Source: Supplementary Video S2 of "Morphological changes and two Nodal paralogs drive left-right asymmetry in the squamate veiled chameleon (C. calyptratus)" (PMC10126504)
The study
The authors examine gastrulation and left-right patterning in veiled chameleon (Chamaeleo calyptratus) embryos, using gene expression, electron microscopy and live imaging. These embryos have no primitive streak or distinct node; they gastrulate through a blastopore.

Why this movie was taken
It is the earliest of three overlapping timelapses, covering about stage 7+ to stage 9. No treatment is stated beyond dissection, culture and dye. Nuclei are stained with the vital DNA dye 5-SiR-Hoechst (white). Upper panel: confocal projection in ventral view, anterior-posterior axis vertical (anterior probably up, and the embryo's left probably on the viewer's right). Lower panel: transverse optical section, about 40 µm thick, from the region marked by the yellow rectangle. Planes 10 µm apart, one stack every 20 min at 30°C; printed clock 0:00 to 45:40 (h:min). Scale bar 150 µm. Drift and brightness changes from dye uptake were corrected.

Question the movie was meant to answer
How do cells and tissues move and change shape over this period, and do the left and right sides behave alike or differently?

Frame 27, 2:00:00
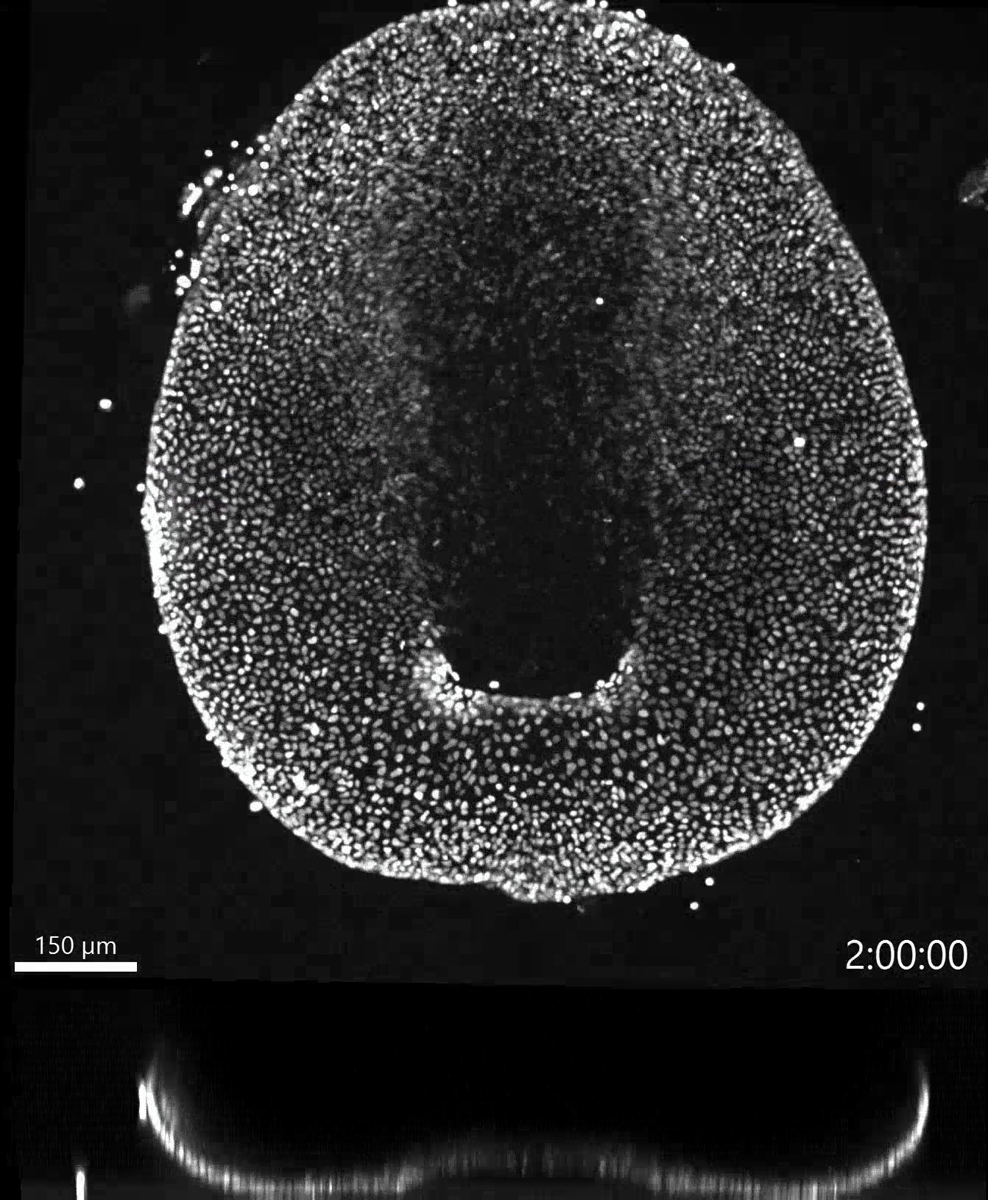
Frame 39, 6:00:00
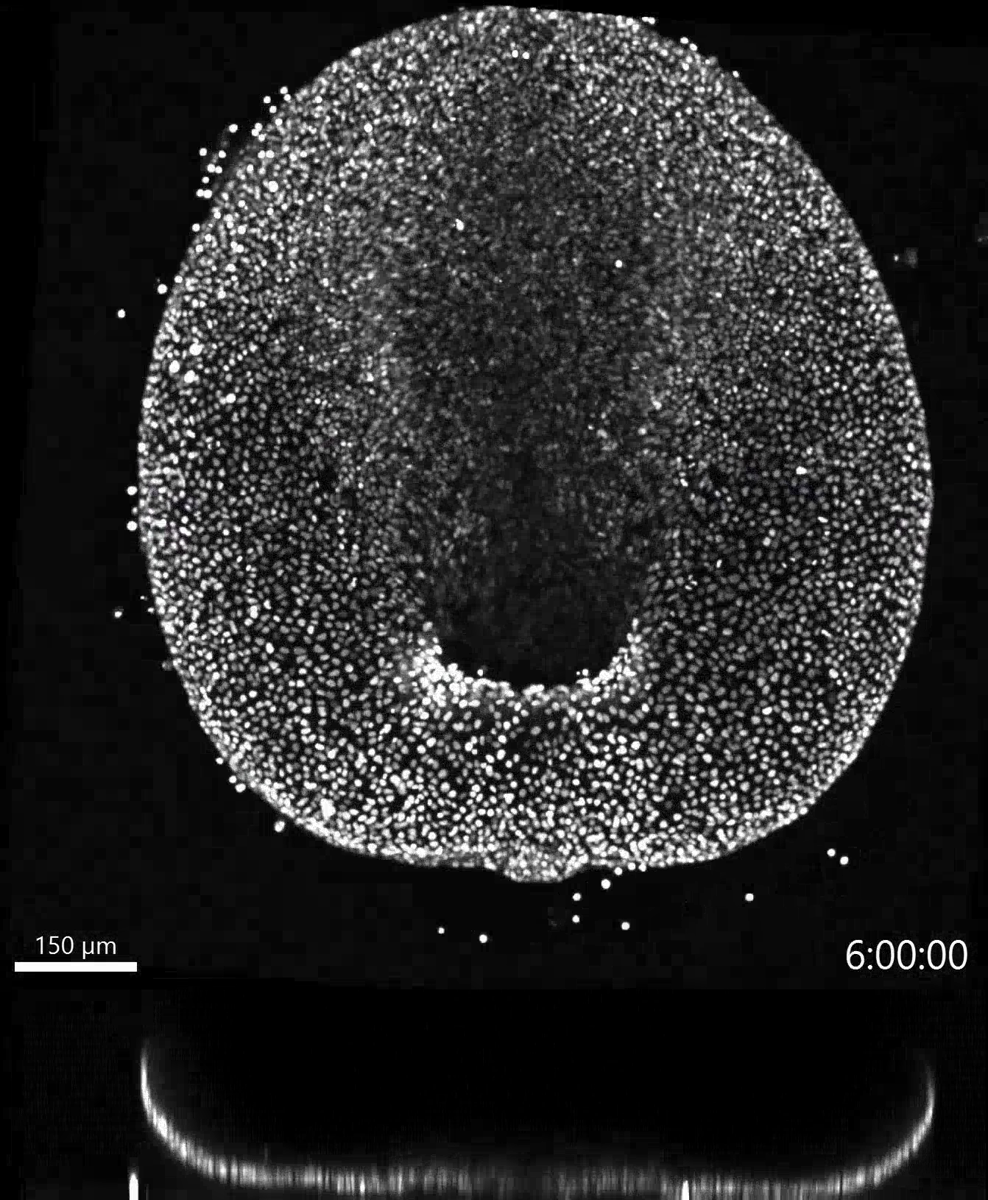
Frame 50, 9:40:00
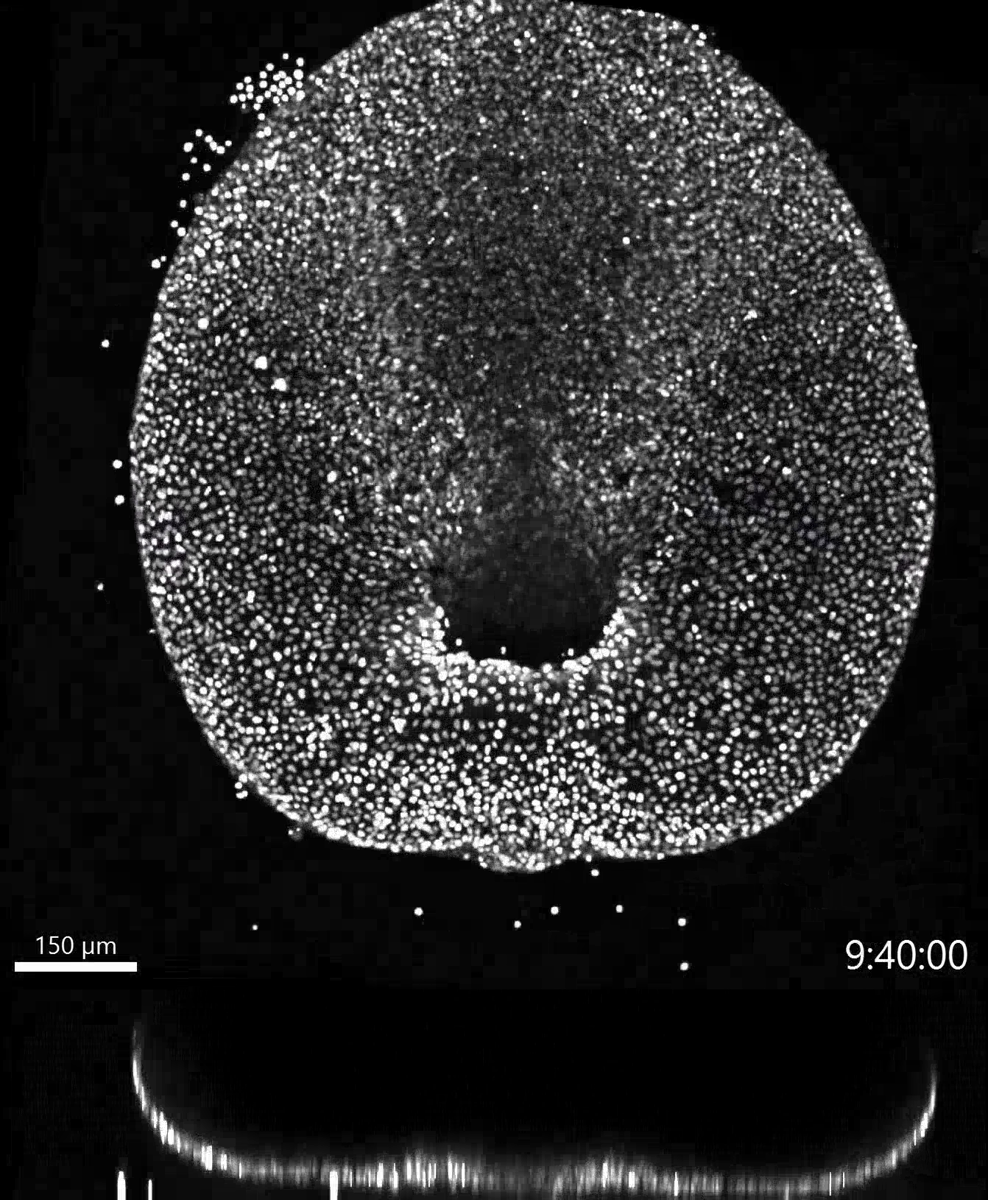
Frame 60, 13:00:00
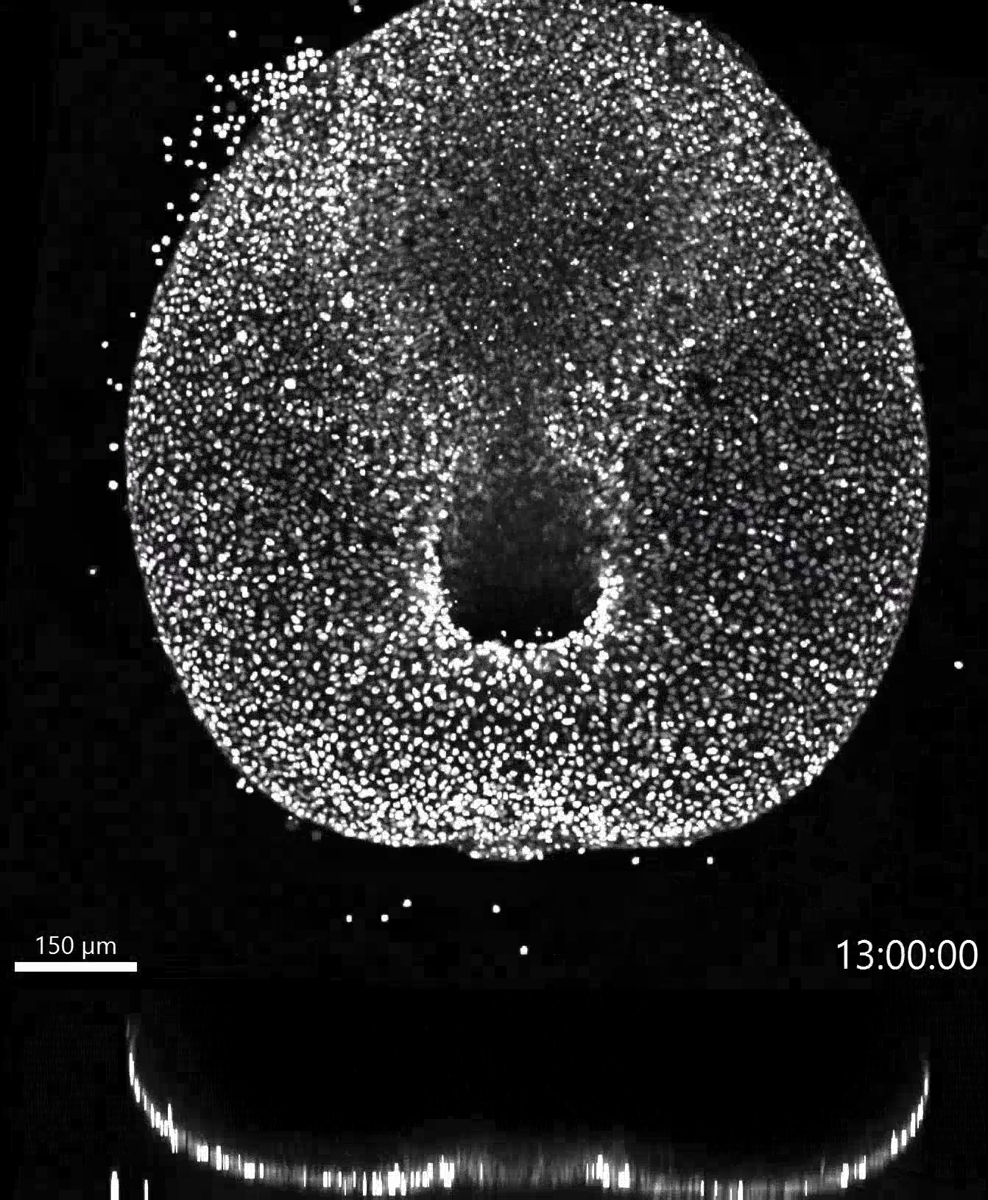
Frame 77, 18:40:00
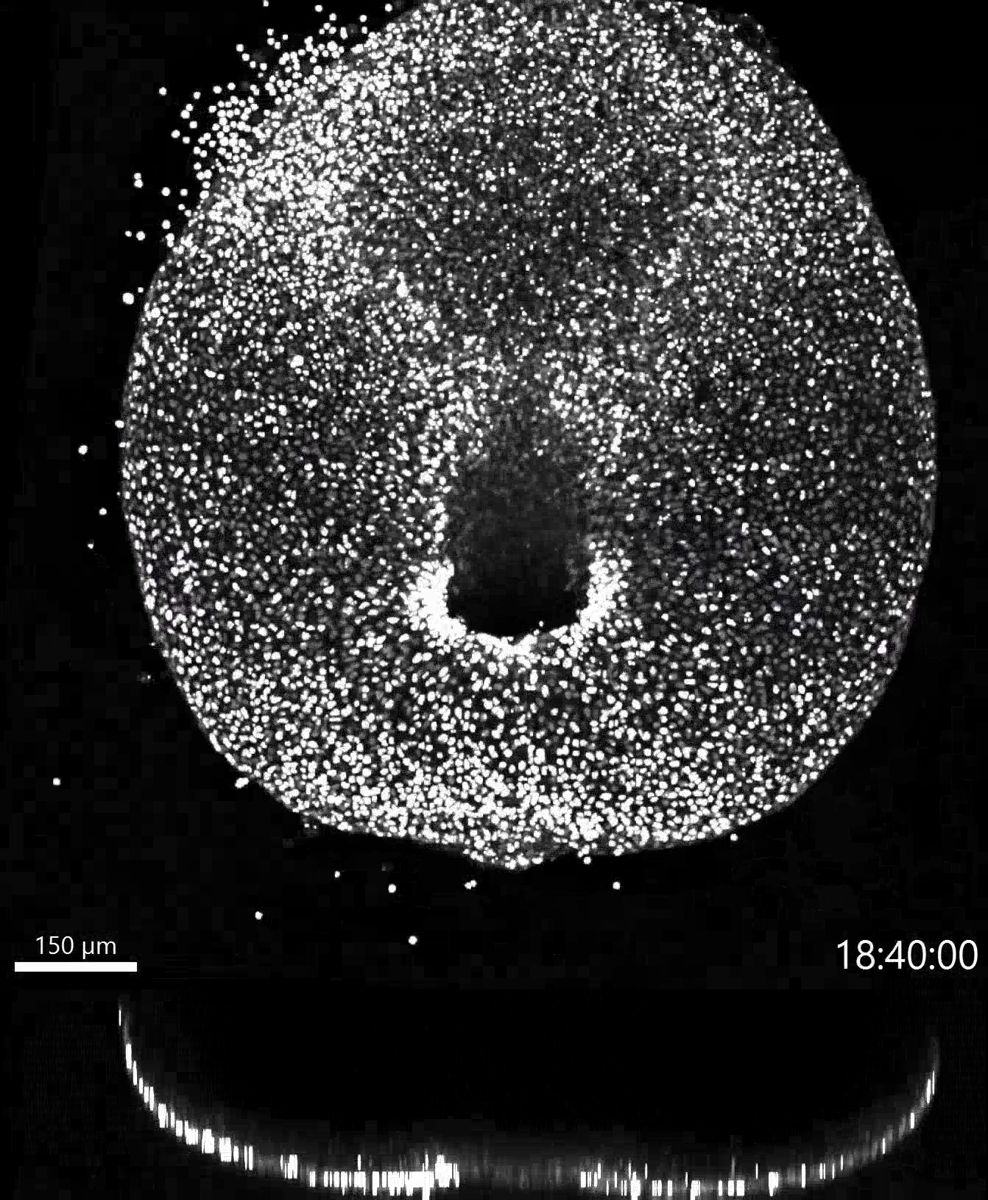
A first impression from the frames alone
Mirror-image paired flow in an embryo with no primitive streak. Seen: midline tissue runs forward (about 20 µm/h relative to the outer flanks early, slowing later) while the flanks first sweep outward and backward. The flow is present by 2:00 and persists to about 41:00. Known: chick embryos show comparable paired polonaise flows around a streak. Inference: the large-scale flow does not need a streak and may be driven by a blastopore or by convergence of deeper tissue. The moving layer (endoderm/hypoblast, chordal or epiblast) is not identified, and that decides what the resemblance means.

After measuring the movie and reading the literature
Chameleon gastrula shows already-reported paired swirling cell flow
In one cultured chameleon embryo, tissue moves forward along the midline and backward along both flanks as two mirror-image swirls; the authors already call this chick-like, but the cell layer that moves and its driver remain unknown.

What could not be tested comes first. No layer is labelled, no treatment or fixed explant is available, and only one embryo covers these stages. Layer, driver and generality therefore stay open.

The reader saw a real movement in that embryo (1 of 1). Midline tissue ahead of the blastopore moved forward relative to the outer flanks in 123 of 123 frame pairs to 41 h: about 20 µm/h for 13 hours, 12-13 to about 31 h, 6 by 36-41 h, and nearly nothing afterwards. The two sides rotated in opposite senses in 10 of 10 time blocks. Matching nuclei by a second method agreed in 23 of 24 samples, though the early midline had almost no detectable nuclei. Drift correction cannot create opposite swirls.

There are three phases. For six hours the flanks spread outward at 16-21 µm/h while the midline vault flattens; simple stretch explains much of this at first, so settling of the explant may contribute. From 6 to 20 h true paired loops run: forward in the middle, back along the flanks, inward behind the blastopore. From 20 to 41 h tissue converges on the midline and the opening narrows. Sideways mirror symmetry is weaker after 10 h (0.42-0.70). Rotation continues long after spreading stops, so passive flattening is unlikely to explain everything.

Later stages give mixed support: 1 of 2 other embryos (S3) shows a weak, fading pair; S4 shows slight forward motion without it.

Which layer moves is inference. Chick polonaise movement is an epiblast flow. Here the view is ventral, and the paper's stage 7 and 7+ sections show several layers with a lumen under the midline. At 6-13 h forward speed is highest just ahead of the lip and near zero behind it, as if tissue emerges there. Against that, divergence at the lip is no higher than in the flanks until 31 h, and the speed peak later sits well ahead of the lip. The velocity profile is smooth, which argues against two slipping layers, but windows are 79 µm wide. I put a major lower-layer part at about even odds.

The finding is not new. The source paper says polonaise movements are clearly visible in this very video, in an embryo it describes as streakless, although Figure 5 plots no flow. In chick, experiments already show that such flow can start without normal streak extension. What I add is numbers for one embryo and a caution about the layer. Layer-specific labels in several embryos would settle whether "polonaise" is the right name.

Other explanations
(1) Chick-like epiblast polonaise movement, as the authors say. For: paired counter-rotating loops with posterior inward turning; no excess divergence at the lip. Against or open: ventral view, multilayered stage 7+ embryo, no layer label, a blastopore already formed. About 40%, as the complete account.

(2) Two stacked layers moving oppositely, merged by projection. For: maximum projections and 10 µm planes cannot exclude it. Against: the AP velocity profile is smooth, half-width about 200 µm, with no step at the strip edge about 100 µm from the midline. PIV smooths over 79 µm, so a narrow slip zone could be missed. About 15%; overlaps with the lower-layer reading.

(3) Passive relaxation or flattening of the explant. For: the first hours fit a stretch field best and the vault flattens then. Against: rotation continues for more than 30 h after flattening. No fixed or inhibited explant exists to test it. Likely contributes to the 0-6 h outward sweep (about 50%); as the cause of the whole flow, about 5%.

(4) Drift, registration or brightness correction. Against: rigid correction cannot make opposite vortices; still frames give zero; spot matching agrees. About 1%.

(5) Growth alone. Mean divergence was 3.9 %/h early but within about ±1.2 %/h from 6 to 41 h, so it cannot make the loops. About 2%.

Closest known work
NEAREST: PMC10126504 (source, opened): same movie, same comparison with chick, same statement of no streak. Left as new here: only the velocity, vorticity and three-phase timing in that one embryo, and the unsettled layer question.
PMC11087055 (Asai 2024, passages read): chick polonaise can begin or be induced when streak extension is blocked. Same conclusion that flow is not tightly coupled to a streak; differs in species, layer and experiments.
PMC11831138 (Asai 2025, passages read): chick counter-rotating flow mapped by PIV, with right-sided dominance after 6 h; starts before the streak. The chameleon vortices here are near equal on the two sides (n = 1).
PMC12975908 (2026 review, passages read): vortical flows do not strictly require streak formation.
PMC10699781 (Serra 2023, passages read): actomyosin model giving a reptile-like mode without ingression, tested in chick, not in reptile.
PMC10216749 (2023 review, passages read): reptile bimodal gastrulation, involution in the blastoporal canal and ingression in the plate; cites Stower 2015 for chameleon.
PMC13392392 (chameleon lumenogenesis, keyword passages only): earlier stage; the passage returned calls for live imaging and shows no such flow.
PMC2442194 (turtle gastrula; listing only, not opened): gene expression.

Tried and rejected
Global drift or registration: rejected by opposite vortices and drift-independent relative speeds. Passive flattening as the whole cause: rejected from timing only. A strong tissue source at the lip: suggested by the speed jump at 6-13 h, not supported by divergence. Outline segmentation as a spreading measure: unreliable at frame 24 because of background and debris; otherwise roughly constant. Sharp layer slip at the dark strip's edge: not seen at PIV resolution. Left-right flow bias: flank back-speed is higher on the viewer's right early (22.8 versus 16.4 µm/h), but vorticity is near equal and whole-image rotation confounds it, so not claimed. The first S4 control window (frames 4-28) was mostly still lead-in and gave zero; it was rerun on moving frames.

